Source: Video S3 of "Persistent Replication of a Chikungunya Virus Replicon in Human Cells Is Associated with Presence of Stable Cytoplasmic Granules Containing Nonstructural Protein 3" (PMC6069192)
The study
The authors made a human HuH-7 cell line carrying a noncytotoxic CHIKV replicon that encodes SNAP-tagged nsP3 and a ZsGreen reporter, and use high-resolution microscopy to study where nsP3 is and how it behaves in these cells.

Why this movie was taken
It is part of the live-cell description of nsP3. SNAP-nsP3 is labelled with the dye BG-TMR-Star and shown in grayscale (brighter means more label); ZsGreen is not shown. Images are single optical slices from instant structured illumination microscopy (iSIM) at 37°C, one every 88 ms. The movie shows cropped, zoomed-in, deconvolved views for Tracks 1-3, each with its track overlaid and again without it ("Track X hidden"). The coloured line is a manually made tracking overlay, not a cell structure. Contrast was set separately for each crop, so brightness cannot be compared between clips. The clock is printed at the top and probably restarts with each clip. Scale bar 2 µm.

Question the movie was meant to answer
How do nsP3-labelled objects behave over seconds in living replicon-carrying cells, and do objects in the same view differ?

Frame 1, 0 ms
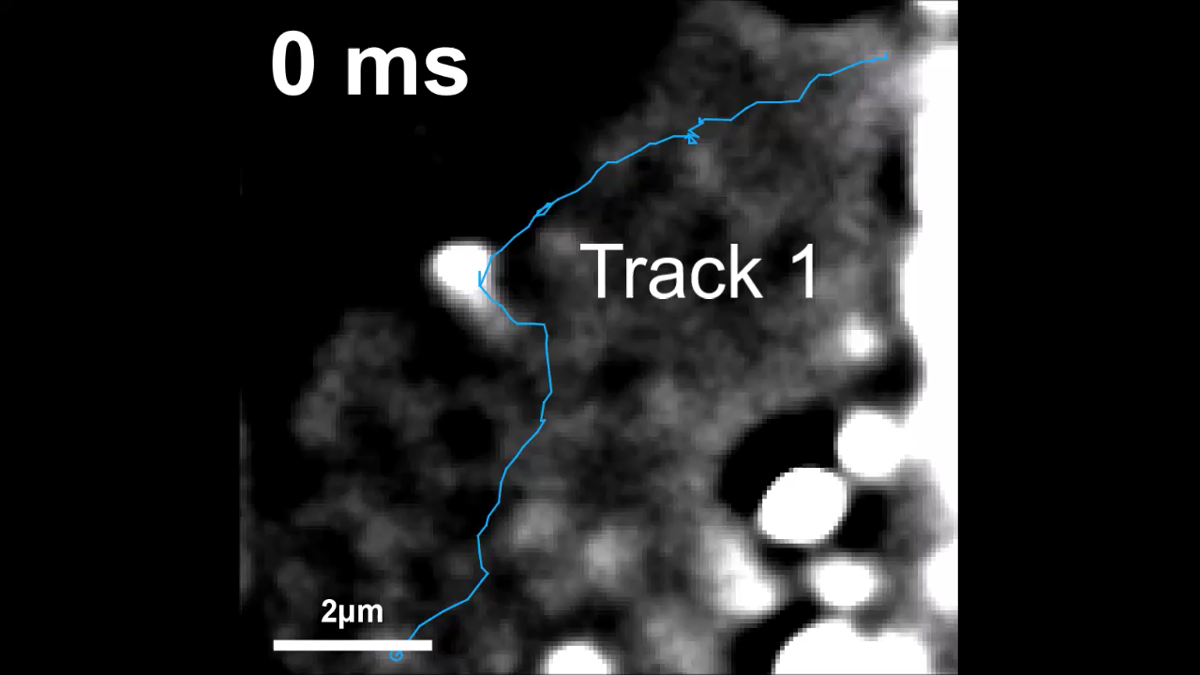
These human HuH-7 cells carry a self-replicating chikungunya RNA that makes nonstructural proteins without killing the host. One of these, nsP3, is essential for viral RNA replication. In other work, its macrodomain binds ADP-ribose, its zinc-binding domain supports RNA synthesis, and its disordered tail recruits host proteins such as G3BP, helping nsP3 gather into cytoplasmic granules. The SNAP tag binds TMR-Star covalently, so the signal reports nsP3 itself, not RNA or active replication complexes. The movie asks whether these assemblies stay put, jiggle or travel.

Here nsP3 occupies at least two states: a dim, uneven pool through what is probably thin peripheral cytoplasm, and compact granules from about half a micrometre to over one micrometre across. Granules crowd beside a large saturated mass, probably an nsP3-rich, thicker cell region, while another sits alone near the apparent cell margin with a fainter tail. Saturation inflates these sizes, and deconvolution may create the dark halos, so they need not be vacuoles.

The overlaid track runs roughly 12 µm, with long directed stretches and small knots. That predicts runs and pauses, perhaps along the cytoskeleton, but a single frame shows neither motion, direction nor which assembly was followed.

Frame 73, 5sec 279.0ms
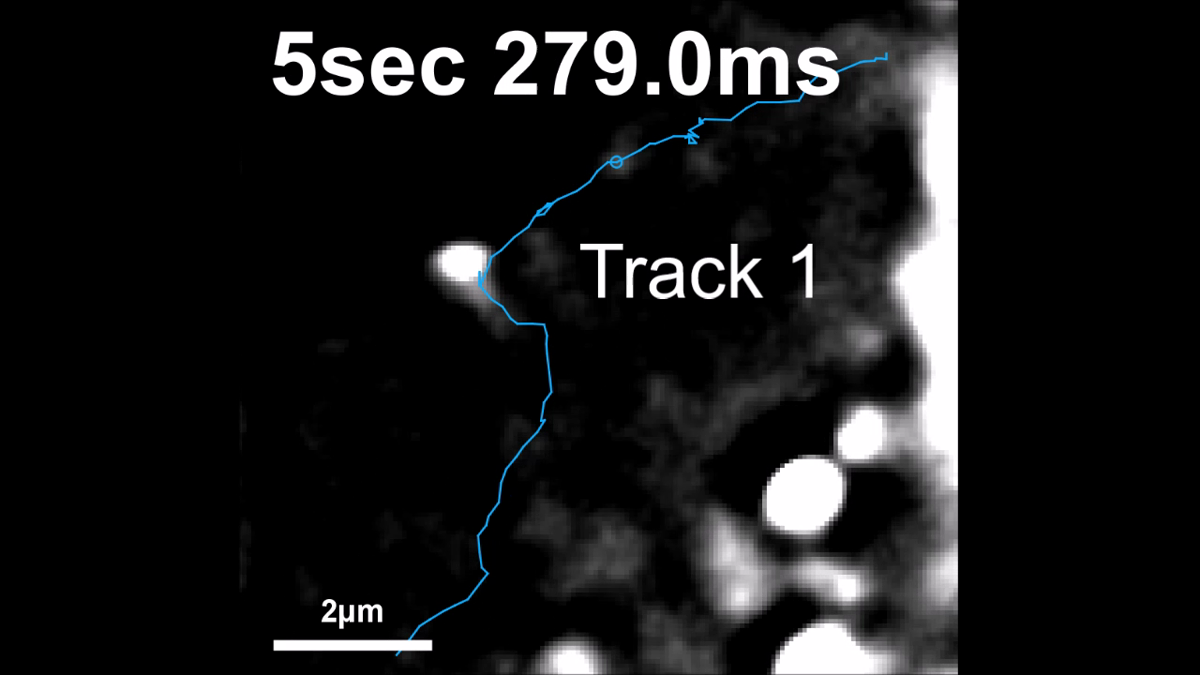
A small nsP3 assembly is being carried through the cytoplasm while larger granules around it stay anchored. The traveller is a dim spot about 0.3 µm across, not the bright granule the track skirts. It covers roughly 8 µm in 5.3 s: about 2 µm/s at first and still about 1.5 to 1.8 µm/s past that granule. Only beyond it, at the small knot, does it stall, making almost no net progress from about 4.0 to 4.8 s and slipping back about 0.3 µm before speeding up again. It emerges from the granule without visible fusion.

As it restarts it meets oncoming traffic: a fainter nsP3 assembly runs along the same route from the side of the nsP3-rich mass, and the two overlap at about 5.0 s.

Such persistence argues against free diffusion, and opposite runs past stationary neighbours argue against bulk flow. The speed and stop-and-go pattern fit motor transport, probably along microtubules; in a purified system, opposing motors alone produced runs, pauses and reversals (PMC10662051). Neither motor nor filament is labelled here.

The big granules barely shift, so size or tethering probably limits their mobility. The diffuse pool and granule edges fade together, most likely through photobleaching, so their apparent shrinkage need not mean nsP3 is leaving.

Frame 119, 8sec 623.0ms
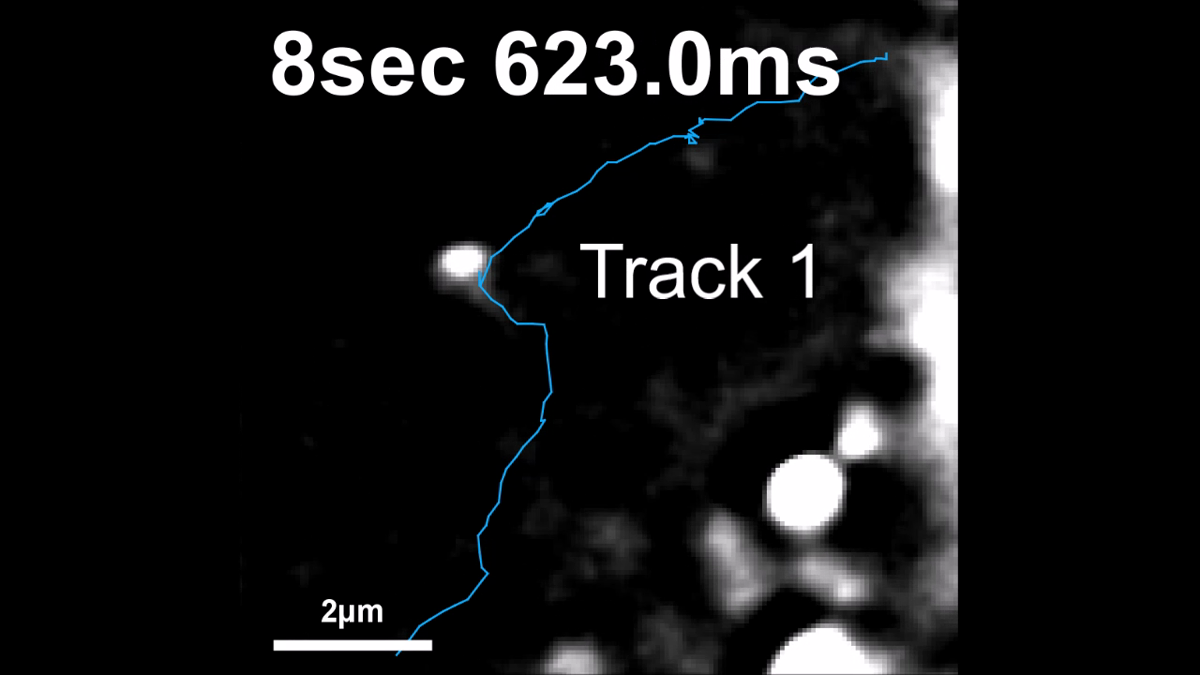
The small nsP3 assembly makes one more run, pauses, then runs again to the edge of the nsP3-rich mass. It covers about 1 µm at roughly 1.7 µm/s, lingers from about 5.8 to 6.9 s, and leaves at about 2.5 µm/s. The printed clock hides part of this last leg, but a compact spot appears just beyond it at 7.8 s, where the track predicts and clearly above the signal there before. It brightens, advances only about 0.3 µm, and fades into the mass's edge by 8.5 s. This is probably the same assembly arriving and slowing, although docking, fusion, focus loss and a different assembly remain possible.

The pause happens beside a dim nsP3 spot that was already there. The two overlap and brighten briefly, then the resident spot stays behind at roughly its earlier brightness, so this looks like contact or crossing without lasting fusion. A roadblock or brief tethering could stall a motor this way.

The mass, unlike the isolated granules, remodels: after about 7.6 s its bright edge withdraws while a lobe that already bulged out dims and spreads as far as a neighbouring spot. It is probably a mobile cluster or moving thick cytoplasm, though shifts through the optical slice could contribute.

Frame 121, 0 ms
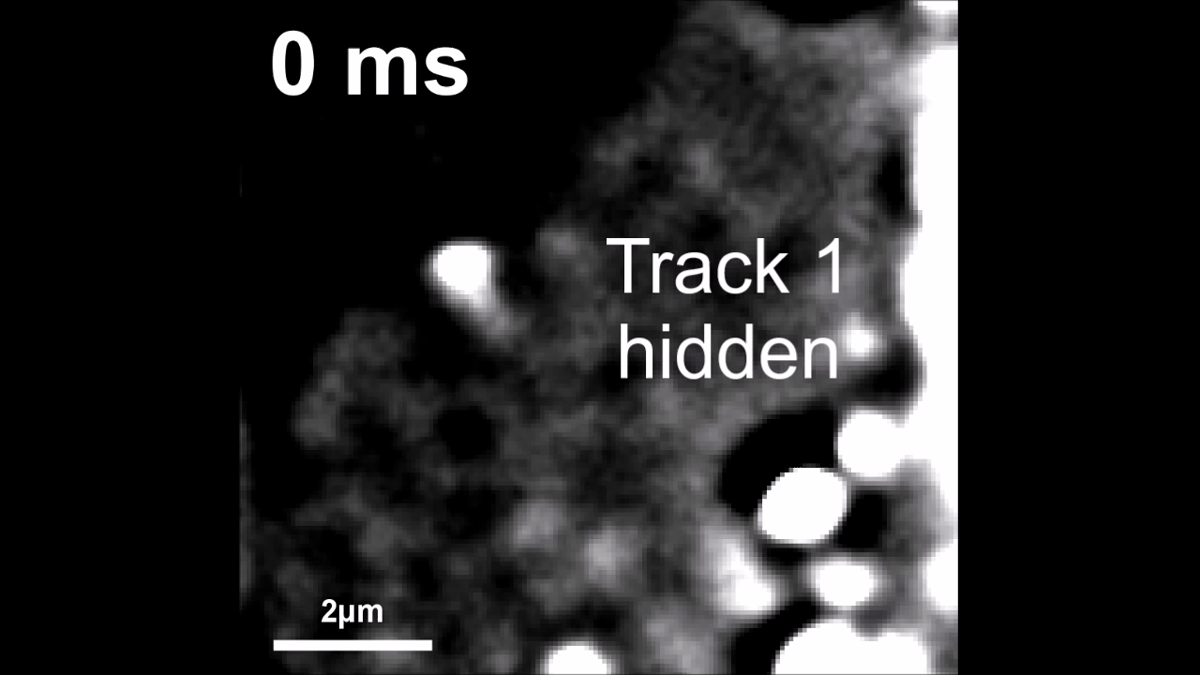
No new biology has happened here: the clip replays the same cell with the Track 1 line removed, so the restored cytoplasmic pool and granule edges are not nsP3 returning or granules regrowing.

Set against the end of the run, this starting state shows how still most nsP3 assemblies were. Over 8.6 s the isolated granule stays within about 0.1 µm and keeps its faint tail, while the large granule near the mass shifts only about 0.2 µm. The dim spot where the traveller later pauses is already present, in nearly the same place, supporting a resident assembly rather than cargo left behind.

That weakens my earlier suggestion that size limits mobility, because this small, dim assembly also stays put. Attachment to a motor, or local tethering, is a likelier difference. The traveller itself cannot be picked out from the uneven pool in this frame; its motion will have to distinguish it.

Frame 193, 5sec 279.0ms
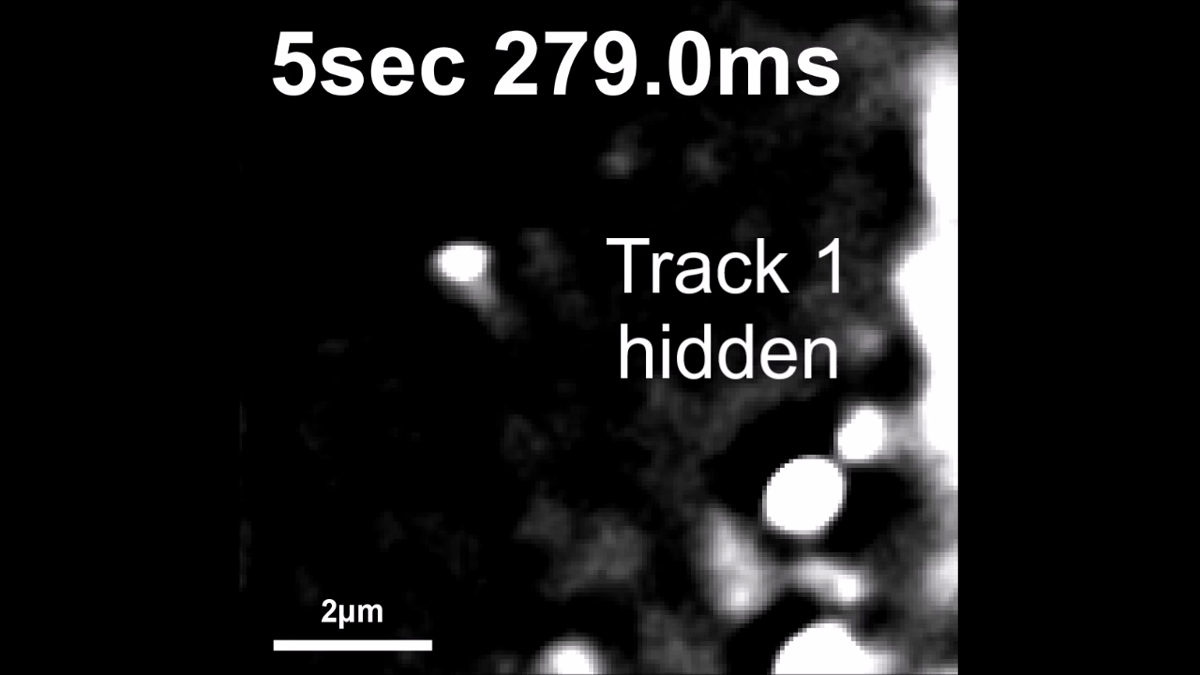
With the line hidden, the nsP3 assembly itself can be followed, confirming directed transport and revealing two-way traffic on its route. It is distinct from the uneven pool by 0.6 s, runs at about 2 µm/s, and eases only to about 1.5 to 1.8 µm/s beside the isolated granule. At 2.6 s it brightens the end of that granule's tail, by 3.5 s it protrudes from the far side, and by 3.8 s it is separate. Its stall and back-step follow, from about 4.0 to 4.8 s, almost a micrometre clear of the granule's edge.

The granule and its tail remain in place, so this looks like close passage or transient contact rather than merger; exchange of some nsP3 cannot be excluded. The granule is a weak obstacle at most, and the back-step suggests motor switching or detachment.

A second, fainter assembly sets off at about 3.5 s from the side of the nsP3-rich mass, passes the dim resident spot near 4.25 s without pausing, and runs about 2 µm/s toward the traveller. They overlap at 5.0 s at close to their summed brightness, then part, and the fainter one nears a dim patch beside the isolated granule by 5.3 s. Crossing without lasting fusion is the simplest reading, although swapped identities cannot be excluded. Opposite runs on one path could reflect opposing motors on one microtubule or a bundle.

The mass also pushes out a lobe by about 0.2 µm between 3.5 and 4.7 s; because the surrounding signal is fading, bleaching cannot explain that local advance, though movement through the slice could.

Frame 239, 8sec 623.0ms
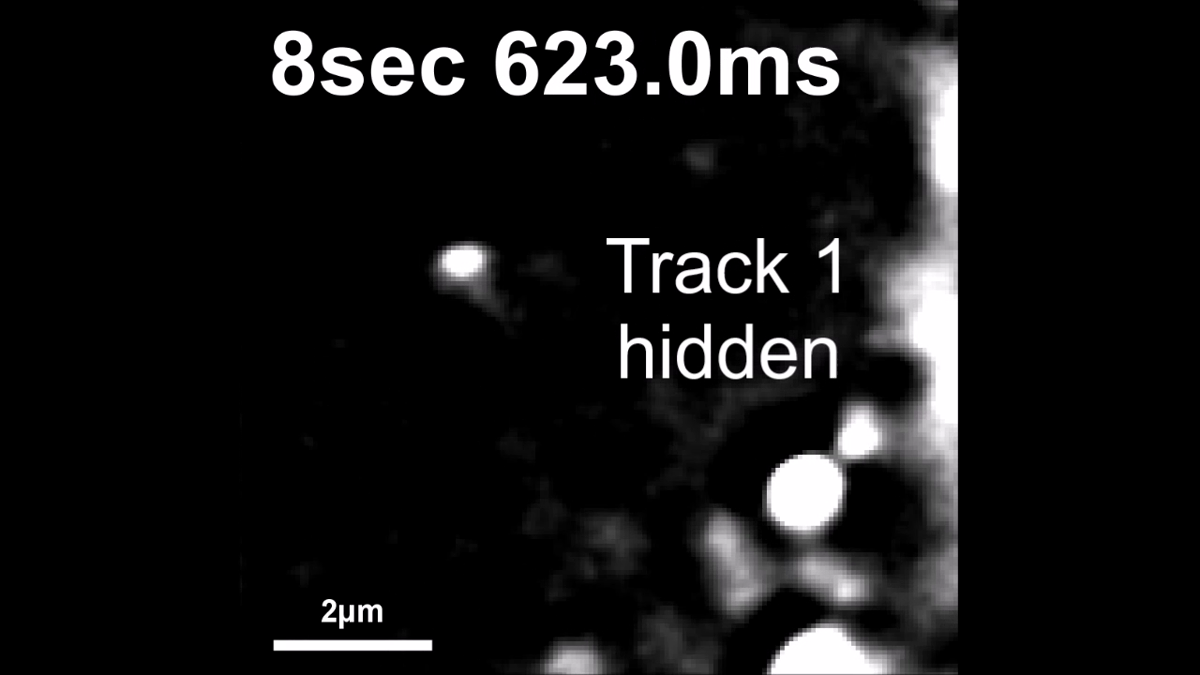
The mobile nsP3 assembly slows sharply when it meets the dim resident one, then passes it without lasting fusion and appears to reach the nsP3-rich mass. It approaches at about 1.7 µm/s, but gains only about 0.2 µm between 5.9 and 6.9 s. At 6.4 s the two overlap as one brighter spot. By 7.0 s they are separate again, with the traveller about 0.6 µm beyond the resident, which stays put. Two assemblies re-emerging favour crossing or transient contact, though exchange of some nsP3 remains possible. Crowding or brief tethering could explain the delay, but the oncoming assembly passed this same resident earlier without one, so contact does not always stall transport.

The traveller then runs at about 2.5 µm/s, partly hidden by the clock. A compact spot emerges on its predicted path at 7.8 s, brightens, creeps to the mass's edge and fades there by 8.5 s. That probably marks arrival; docking, fusion and leaving the slice look alike here.

The mass remodels in bursts: its lobe barely changes from 5.3 to 7.6 s, then by 8.0 s it dims and spreads to join a neighbouring spot as bright edges draw back. The isolated granules hold position and stay sharp, so stage drift or a general focus change is unlikely. Local cytoplasm or clustered granules probably moved, perhaps partly out of the slice; joined signals need not mean fusion.

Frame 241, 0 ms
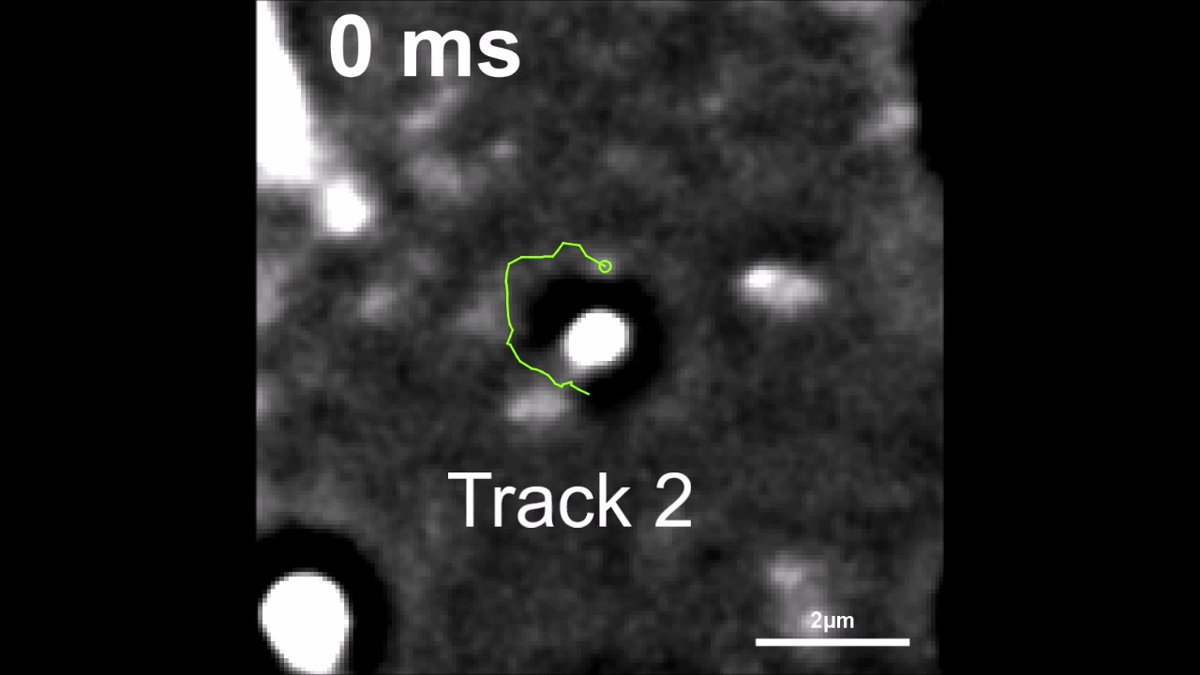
This clip turns to another field, so the fuller cytoplasmic signal reflects a new crop and contrast setting, not nsP3 accumulating. The same organization recurs: a diffuse nsP3 pool holds dim spots and dense granules from about 0.7 to over 1 µm. Some assemblies lie in contact, including a bright spot with a dimmer partner and a faint body close beside the central granule; whether they are joining, splitting or simply adjacent cannot be read from one moment.

The track predicts that another small assembly will travel about 4 µm, curving roughly halfway around the central granule at about 0.7 to 1.5 µm from its centre. Its marker probably gives the starting point. A curved filament could produce this route, as could an obstacle; the changing distance fits tight tethering to the granule less well. The path skirts the dark surround, which may be a deconvolution halo, although its lopsided shape leaves room for an nsP3-excluding organelle. Speed and persistence will help separate transport from confined wandering.

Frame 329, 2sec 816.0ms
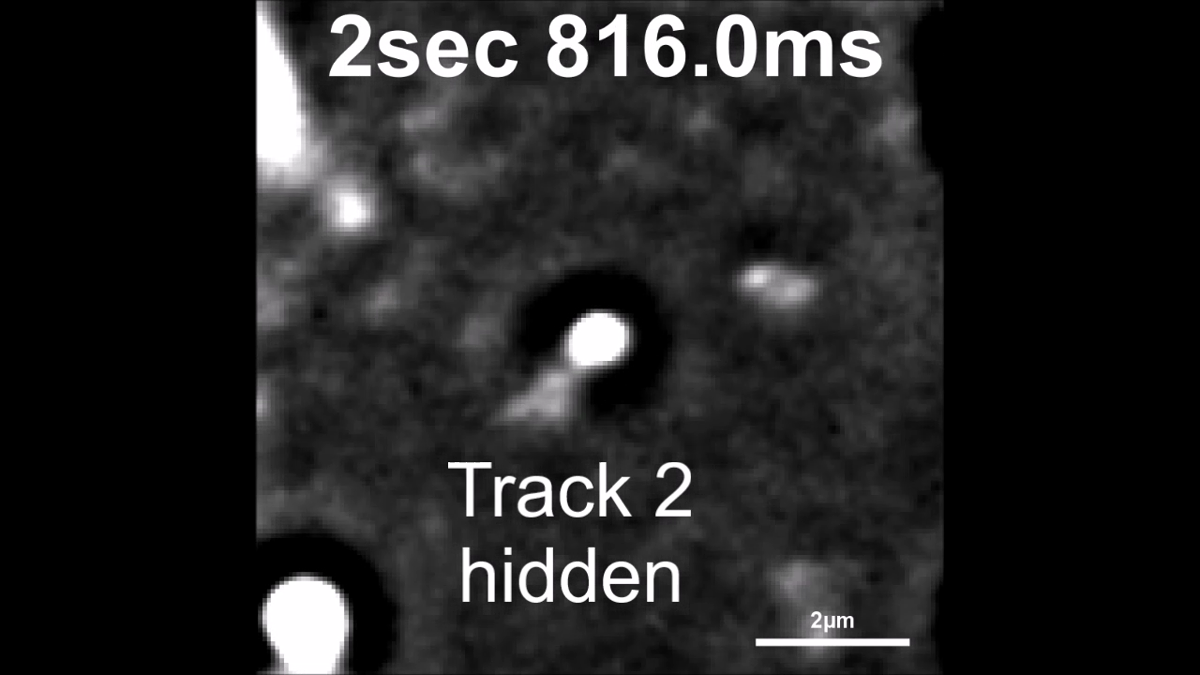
A second small nsP3 assembly travels an arc around the stationary central granule, making directed transport the likely explanation again. The replay without the line shows the same run. The assembly covers about 1.7 µm in the first 1.1 s, keeps up roughly 1.3 µm/s until 2.0 s, then slows to about 0.7 µm/s near the granule. It swings out to about 1.5 µm from the granule's centre at the bend before closing in, which favours a curved filament, probably a microtubule, over tight tethering.

It overlaps a dim resident patch at about 1.3 to 1.7 s and leaves it behind. By 2.8 s it overlaps the faint body beside the granule, forming a bright wedge that strengthens a weak bridge seen earlier. Crowding or transient binding could cause the slowing; fusion or nsP3 transfer is unproven.

The paired spots stay together, while the large corner granule narrows into a neck. Remodelling is possible, but bleaching of saturated signal could also reveal this shape.

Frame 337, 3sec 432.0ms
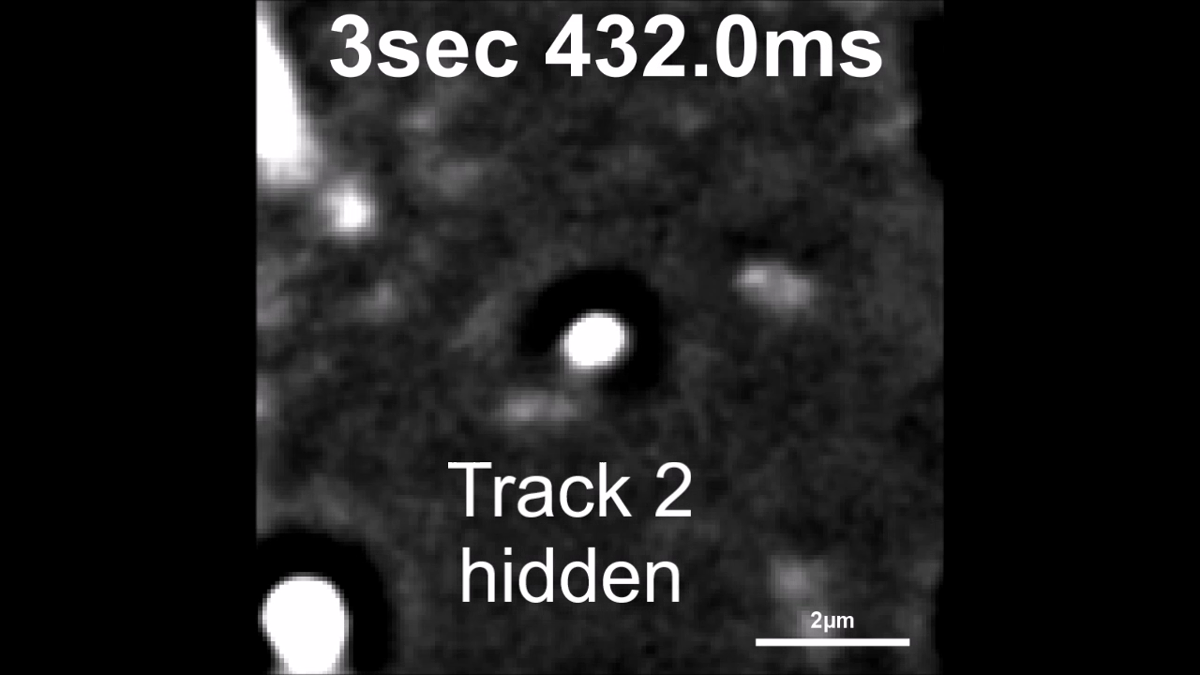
The small nsP3 assembly's encounter beside the central granule loosens without evident fusion to that granule. The bridge is still present at 3.2 s but thinner, and by 3.4 s the wedge has become a separate streak about 1.1 µm long, with the granule nearly unchanged in position and outline. That makes transient contact or close passage the better reading of the earlier bridge, although some nsP3 could have been exchanged, and the granule's saturated signal would hide a small gain.

The streak has a brighter and a dimmer part about half a micrometre apart. These are probably the traveller and the resident faint body, still in contact or unresolved, but I cannot say which is which. Its brightest region has shifted only about 0.3 µm, so the fast run has given way to slow local rearrangement, as expected if a motor stalls or the cargo is briefly tethered.

The paired spots stay together but dim and become harder to separate; bleaching or a small focal shift could explain this without coalescence.

